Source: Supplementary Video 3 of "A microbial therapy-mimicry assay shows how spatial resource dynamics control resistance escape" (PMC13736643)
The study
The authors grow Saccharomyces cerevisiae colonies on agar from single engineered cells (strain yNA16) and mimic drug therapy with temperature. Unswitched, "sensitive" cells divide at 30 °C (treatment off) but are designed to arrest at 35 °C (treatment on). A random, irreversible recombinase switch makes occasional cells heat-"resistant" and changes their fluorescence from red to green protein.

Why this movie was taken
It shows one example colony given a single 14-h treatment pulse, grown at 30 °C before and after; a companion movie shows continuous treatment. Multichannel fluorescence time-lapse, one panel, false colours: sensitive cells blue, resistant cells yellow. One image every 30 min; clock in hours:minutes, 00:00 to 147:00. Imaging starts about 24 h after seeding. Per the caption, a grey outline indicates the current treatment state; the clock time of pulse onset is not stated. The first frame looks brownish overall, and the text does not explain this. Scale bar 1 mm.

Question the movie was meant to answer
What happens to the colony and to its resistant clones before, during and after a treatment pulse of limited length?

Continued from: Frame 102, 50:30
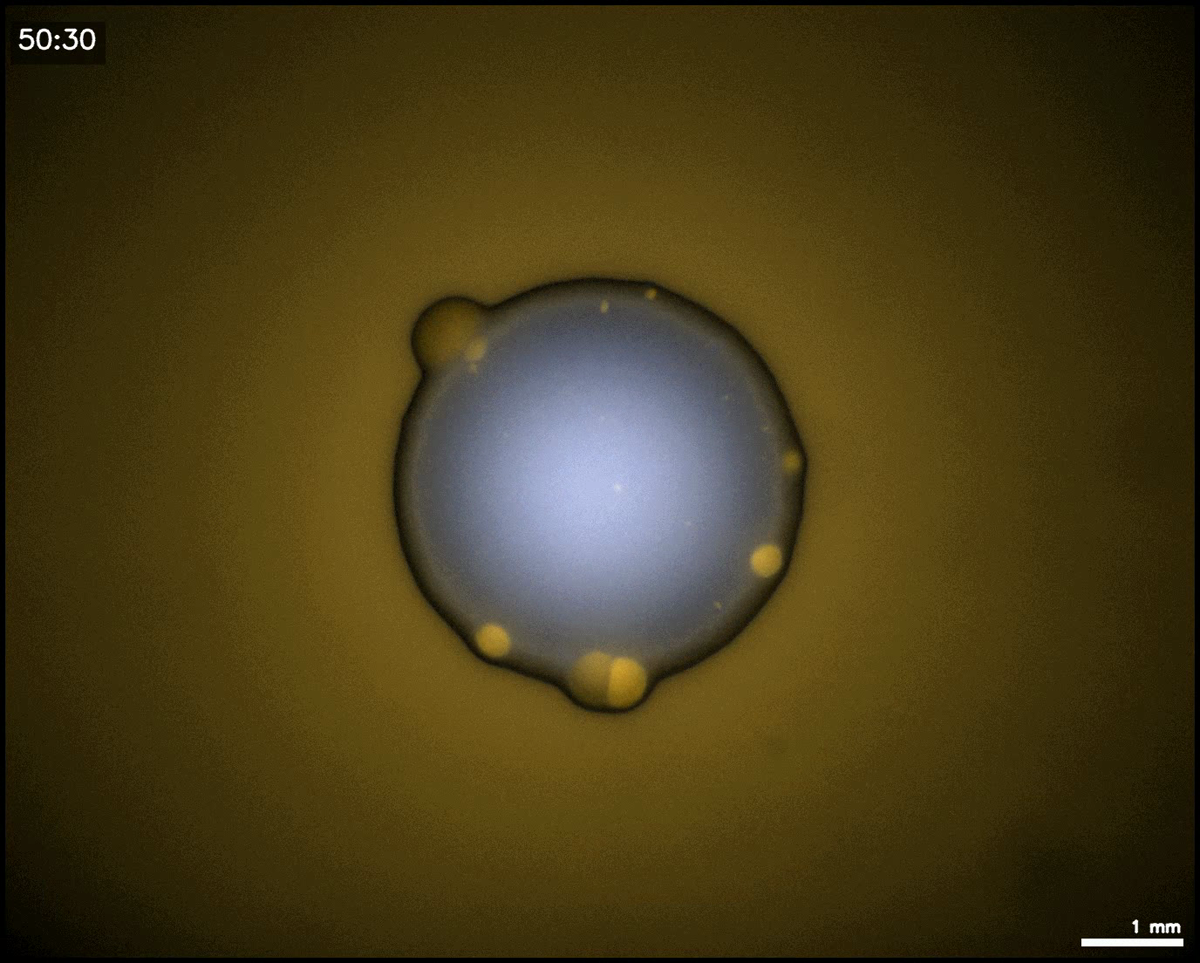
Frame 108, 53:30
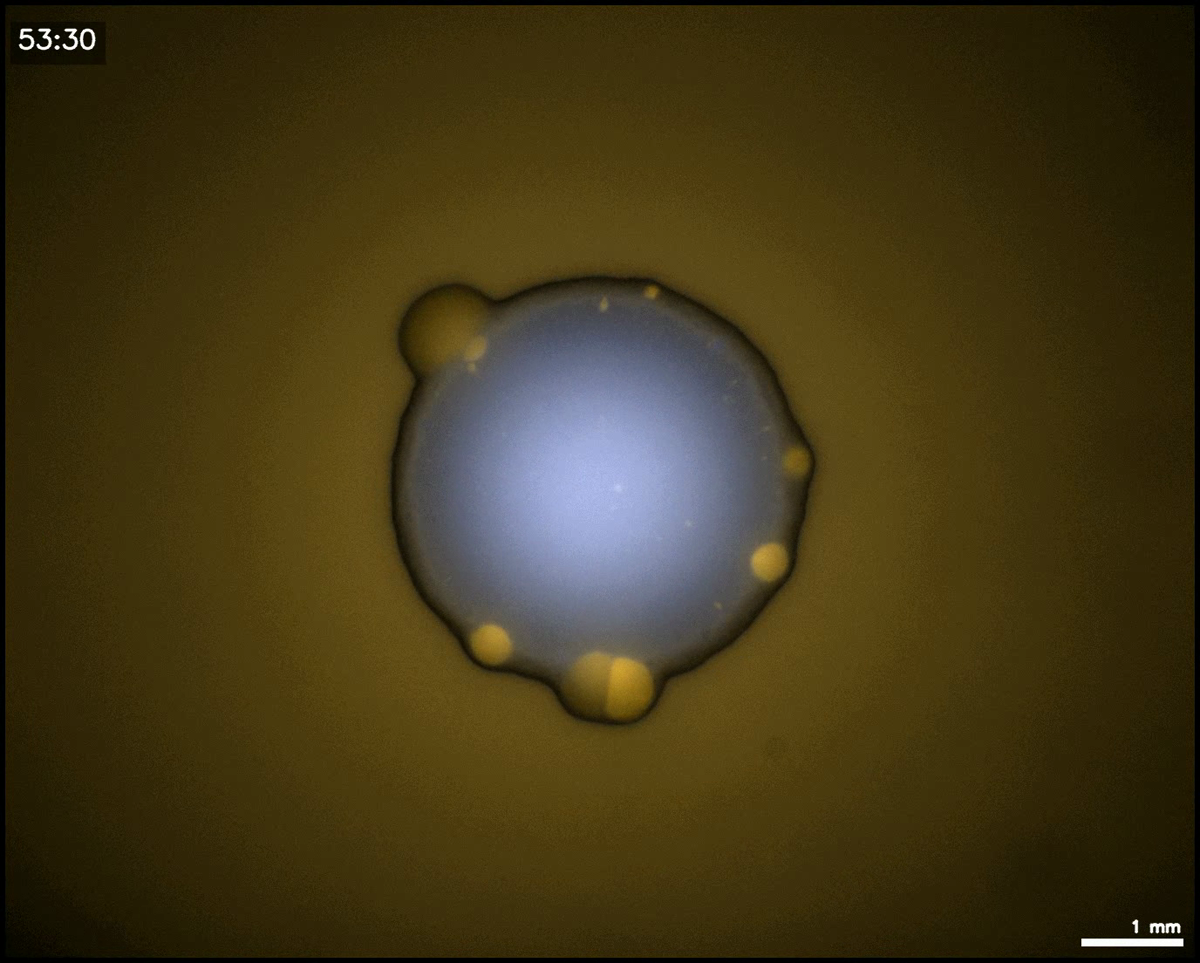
Sensitive cells are beginning to regrow. From about 51:00-52:00, 18-19 h after heat removal, the front between the clones starts to move again. It advances only 4-8 µm per hour averaged over these 3 h, but it does so in every clone-free stretch of the rim, and faster toward the end. My leaning toward lasting damage or death therefore holds at most for part of the population.

Resistant clones still move several times faster. The leading lobe widens to roughly 0.9 mm, its tip advancing about 45 µm per hour. The pair pushes out at nearly 40 µm per hour, and its border stays sharp and almost straight, so neither clone is overtaking the other. A smaller clone on the side flank now raises its own point in the edge, and two bright clones just behind the rim are starting to bulge it. The focus behind the lobe and the interior specks gain little, probably limited by crowding and nutrients.

The lobe, one pair member and the flank clone are all dimmer than the other rim clones, even within one frame. This may reflect inherited reporter levels, though thinner layers in young outgrowths remain possible.

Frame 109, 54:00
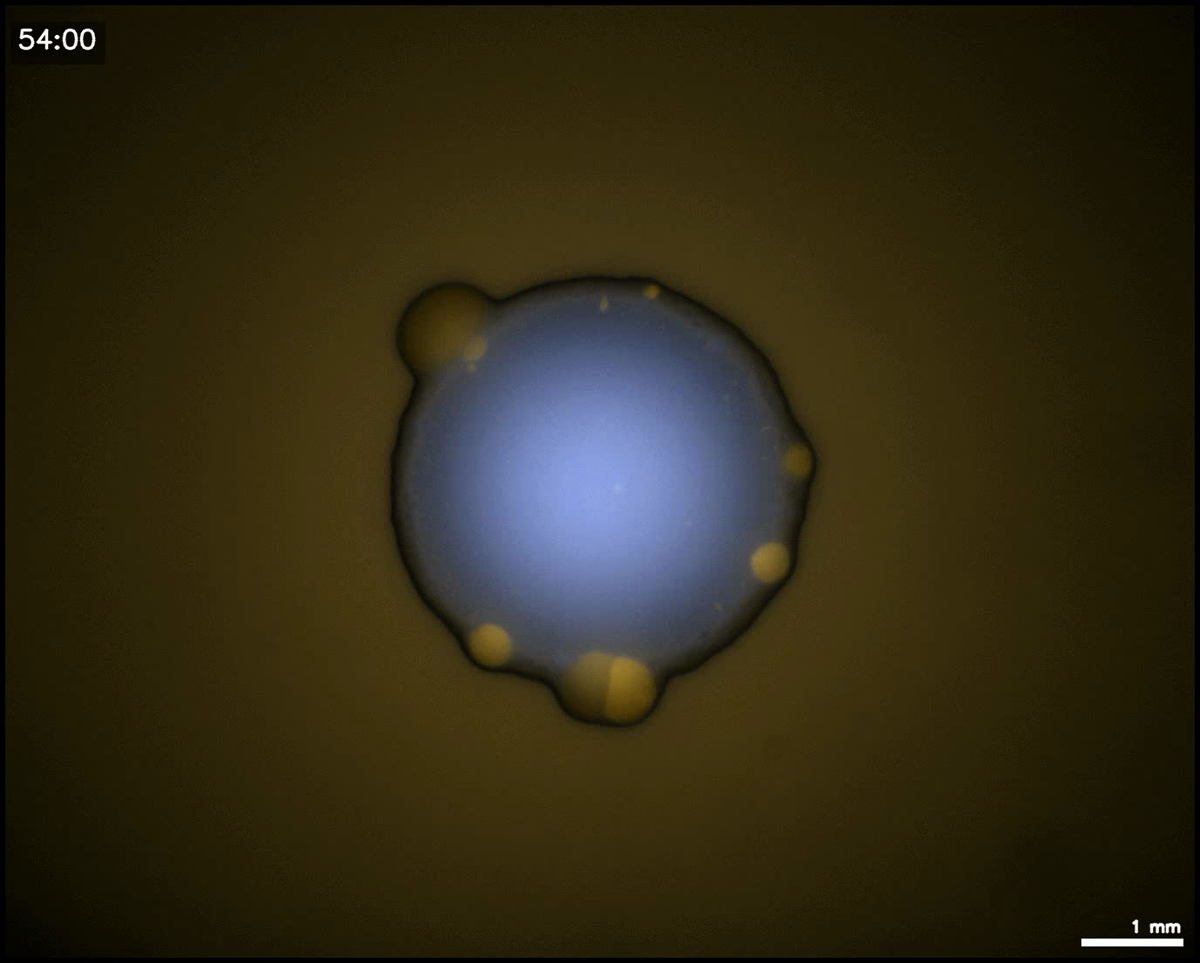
Little changes within this half hour, but the sensitive front is slowly regrowing about 21 h after heat removal: at its current pace of roughly 10-15 µm per hour, the shift expected in 30 minutes is too small to see. Resistant clones on the rim remain faster. The tip of the leading lobe and the outer edge of the pair each move by only about 10-25 µm, close to the measurement limit but in line with their earlier pace. The straight border between the pair's members does not move, so neither clone is displacing the other.

The resistant-channel signal falls across colony and bare agar together, so the clones have not lost reporter, and the interior's altered look says nothing about sensitive-cell recovery; the moving edge does. The ranking of clone brightness survives this drop: the lobe, one pair member and the flank clone remain dimmest. That makes a real difference in reporter per area likely, but it still cannot separate inherited expression level from layer thickness.

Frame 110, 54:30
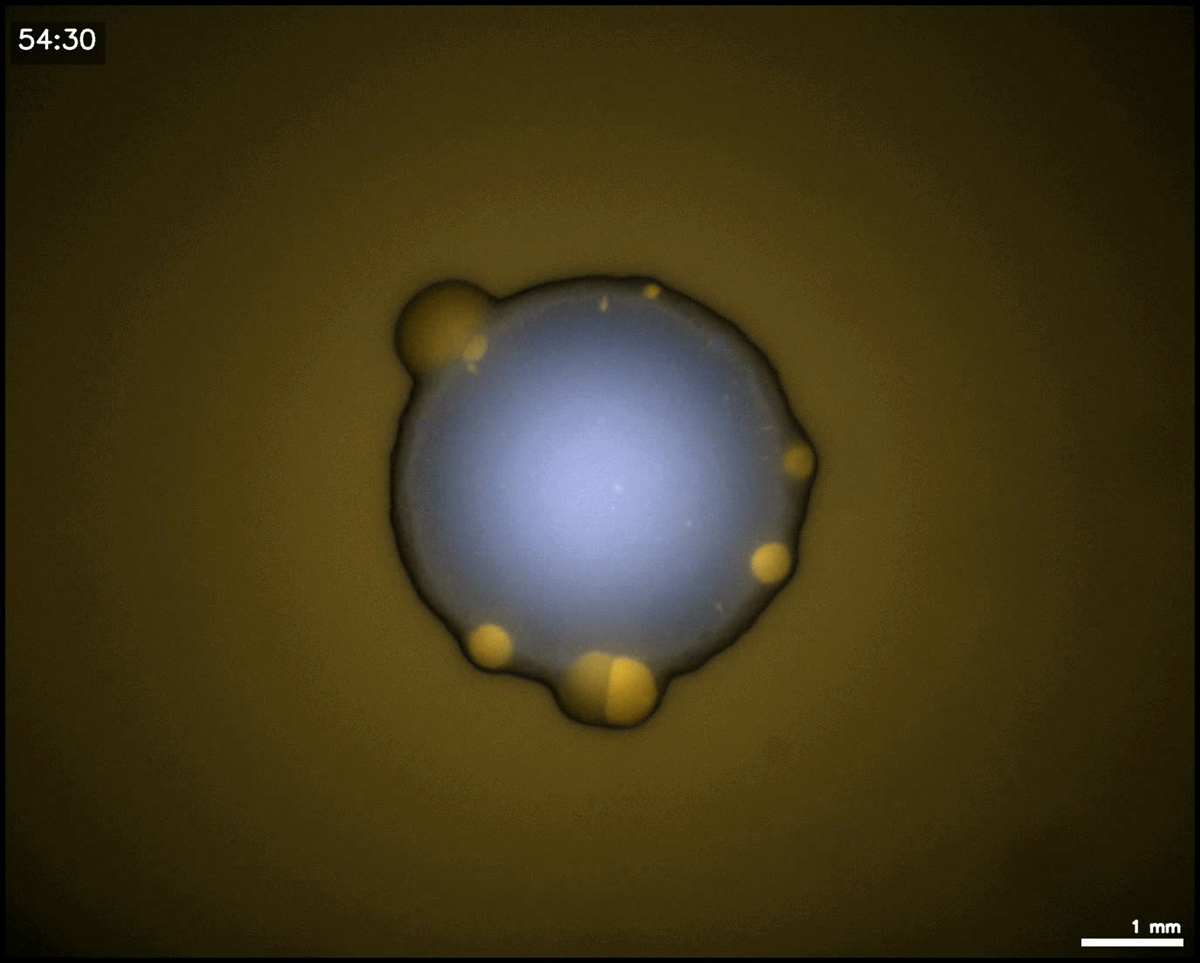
The colony looks the same as half an hour ago, but sensitive regrowth continues to build: its front is now gaining roughly 10-17 µm per hour around most of the clone-free rim, about 21-22 h after heat removal. Resistant clones still move faster. The tip of the leading lobe and the outer edge of the pair each advance by roughly 20 µm in this half hour, near the measurement limit but in line with their earlier pace. The pair's border stays put, so neither clone is gaining on the other.

The resistant-channel signal rises again over colony and bare agar together, so the paler interior is an imaging or display change, not new switching. Specks near the centre show more clearly but are no larger, so they have not visibly begun to grow.

The dim lobe is hardly brighter than bare agar. Its identity as a resistant clone therefore rests as much on its outgrowth while its neighbours were stalled as on its reporter.

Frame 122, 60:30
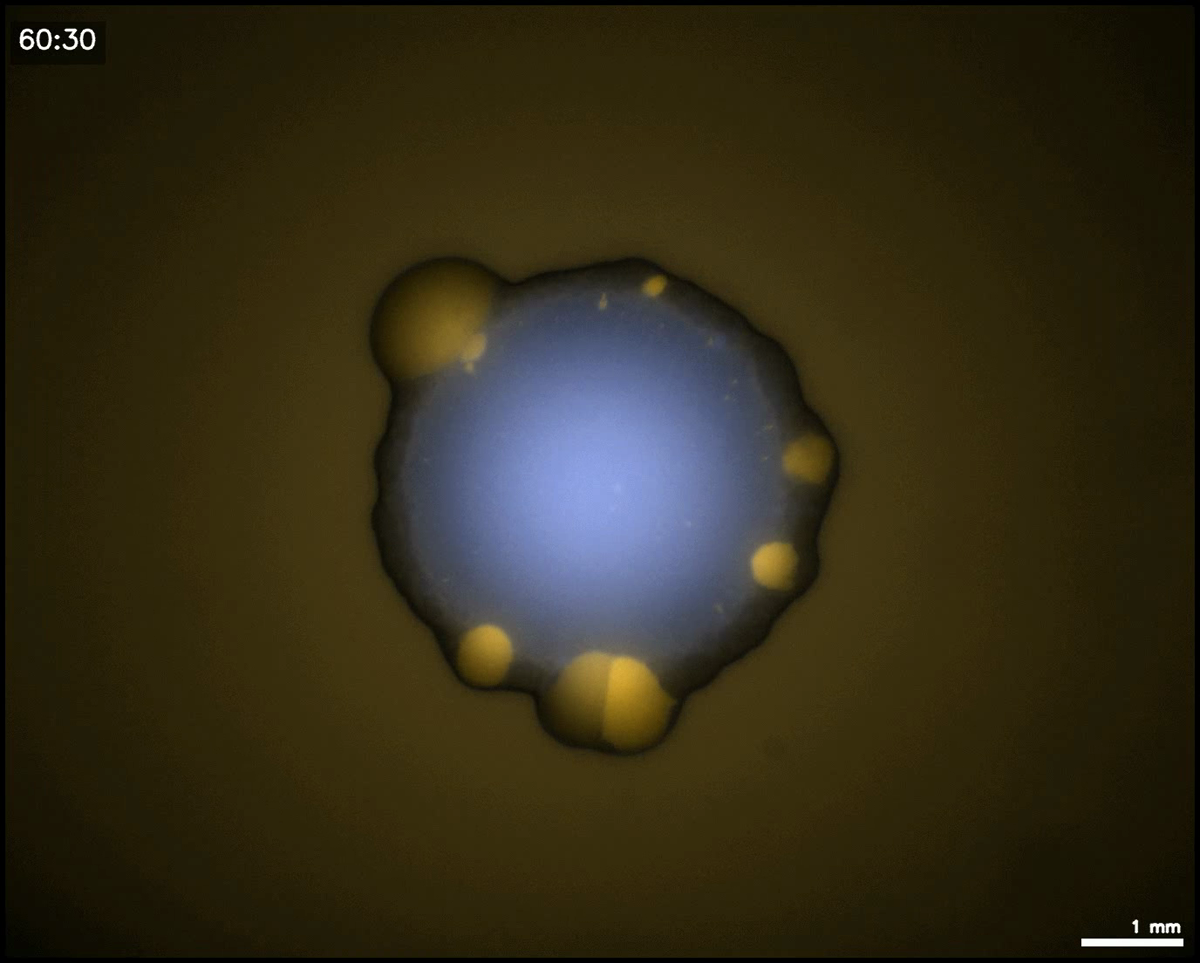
Sensitive regrowth is now accelerating around the whole rim. Clone-free stretches climb from about 10-20 to over 30 µm per hour in the fastest places by 60:30, and the side opposite the flank clone gains about 0.15 mm. The new rim shows little of either reporter, as expected if it is thin and young, so calling it sensitive is an inference. Its scalloped outline suggests regrowth from scattered survivors or early-recovering cells. The gradual build-up of speed also fits small groups of dividing cells spreading along the edge, though slow recovery of many cells would look similar.

This recovery splits the fates of resistant clones. The leading lobe, now about 1.3 mm across, and the pair still advance near 40 µm per hour, and the flank clone also remains at the edge, though its point is less prominent as neighbours catch up. The bright clone next to it instead falls behind a dark rim about 0.2 mm wide, probably being enclosed by regrowing sensitive cells. The small clone on the far side still lies almost at the front, but the edge beside it is already swelling past.

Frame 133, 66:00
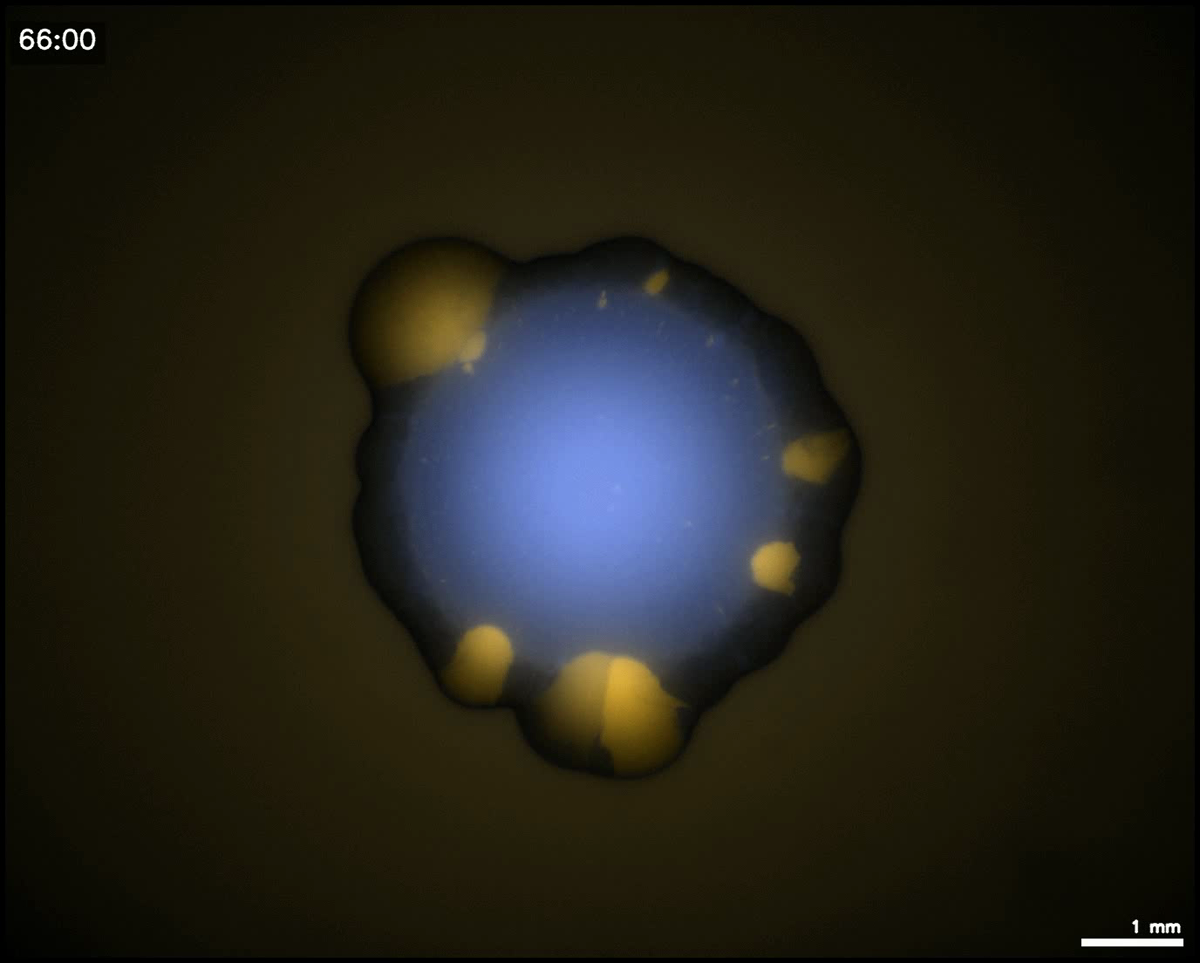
Sensitive regrowth now keeps pace with the resistant clones, ending most of their advantage in front speed. The dark rim opposite the flank clone gains about 0.2 mm in 5.5 h, or 35-40 µm per hour, similar to the leading lobe and the pair. With fronts matched, a clone's fate depends on whether it still holds the edge.

The bright clone next to the flank clone is left about 0.4 mm behind the front, its outer face now blunt and ragged, and the small clone on the far side is likewise buried. The flank clone tapers into a wedge that just reaches the edge, probably squeezed by recovering neighbours. The remaining bright clone, near the pair, instead lengthens outward with the front.

The pair's long-straight border becomes kinked near the rim, where a dark patch caps the dim member. Sensitive cells may be wrapping around it, but dim, thin resistant growth would look similar. Its bright partner still reaches close to the edge, so the two no longer look evenly matched.

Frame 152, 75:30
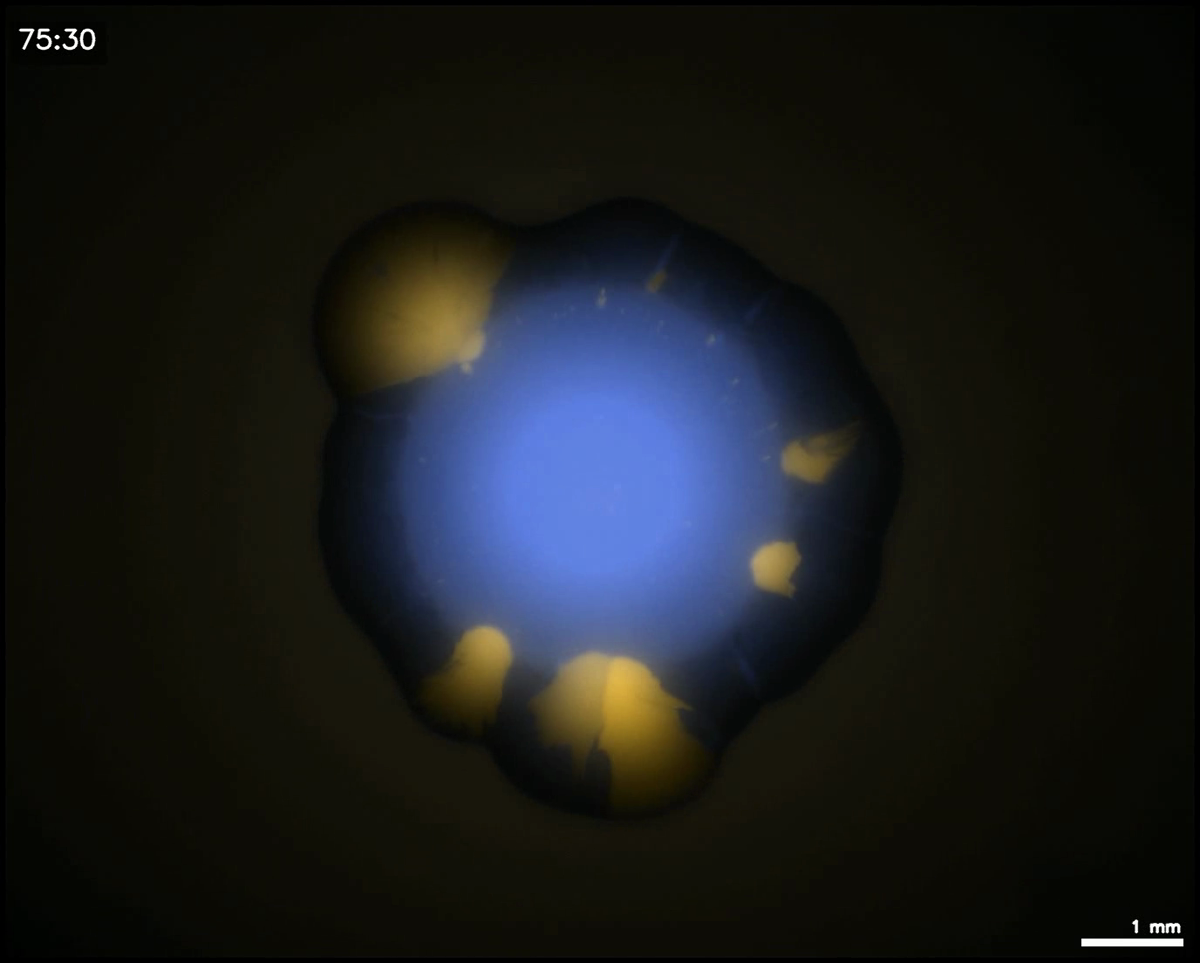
Sensitive cells have rebuilt a continuous growing front, and clones that lost the edge are being sealed in. The regrown rim, previously almost unlabelled, gradually takes on weak sensitive reporter while the agar does not, supporting my inference that it is sensitive. Its scallops smooth out as neighbouring patches of regrowth merge. Faint radial streaks of this reporter may be thicker seams between patches or brighter lineages.

Sensitive regrowth, the leading lobe and the pair's outgrowth all advance about 35-45 µm per hour, so resistance now gives little speed advantage and existing edge position is preserved. The lobe, about 1.9 mm across, and the bright pair member keep their frontage, and the bright clone near the pair fans outward with the edge. The flank clone instead frays into thin streaks ending roughly 0.3 mm behind the front. The dim pair member's ragged outer face also lags behind a widening cap, now more likely sensitive cells than thin resistant growth. The buried clones stay fixed, probably crowded and poorly fed.

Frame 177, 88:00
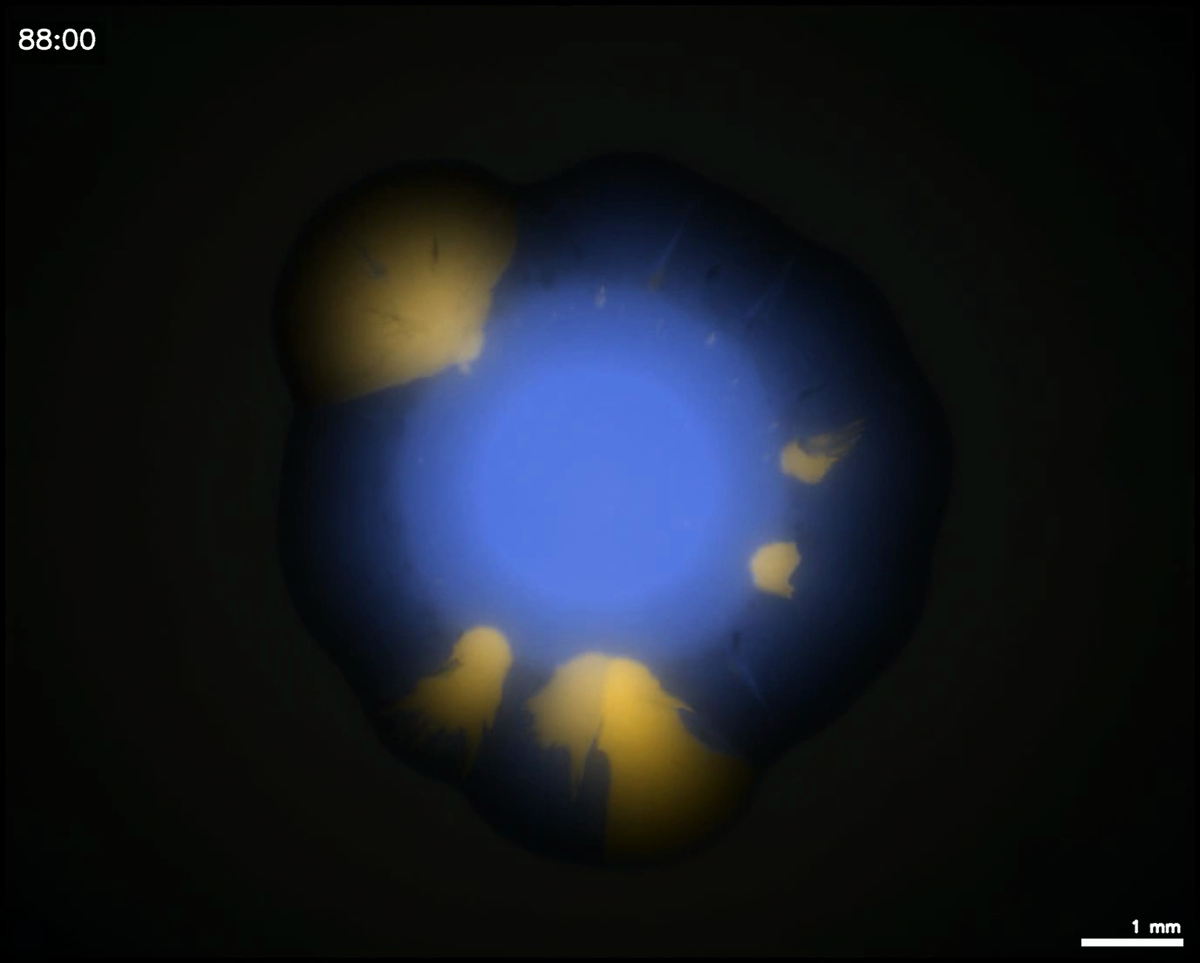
Sensitive cells now advance alongside resistant ones, so the regrown colony largely preserves whichever clones still hold its edge. Sensitive regrowth, the leading lobe and the pair's outgrowth all move about 30-40 µm per hour, leaving resistant cells no clear speed advantage at 30 °C. The outline rounds further as regrowth patches merge.

Sensitive reporter rises in the regrown rim, probably as cells pile up and fluorescent protein matures. It also appears in the cap over the dim pair member, making sensitive overgrowth there much likelier than thin resistant growth.

The bright pair member keeps a broad frontage, and the lobe reaches about 2.4 mm across. The bright clone near the pair loses most of its frontage to sensitive neighbours and frays into narrow threads, but faint resistant reporter continues along some of them close to the front, so it is thinned rather than cut off. The flank clone's tips stay put while the front moves about 0.8 mm beyond them. Buried clones remain the same size, consistent with crowding and poor nutrition: they persist without visibly expanding.

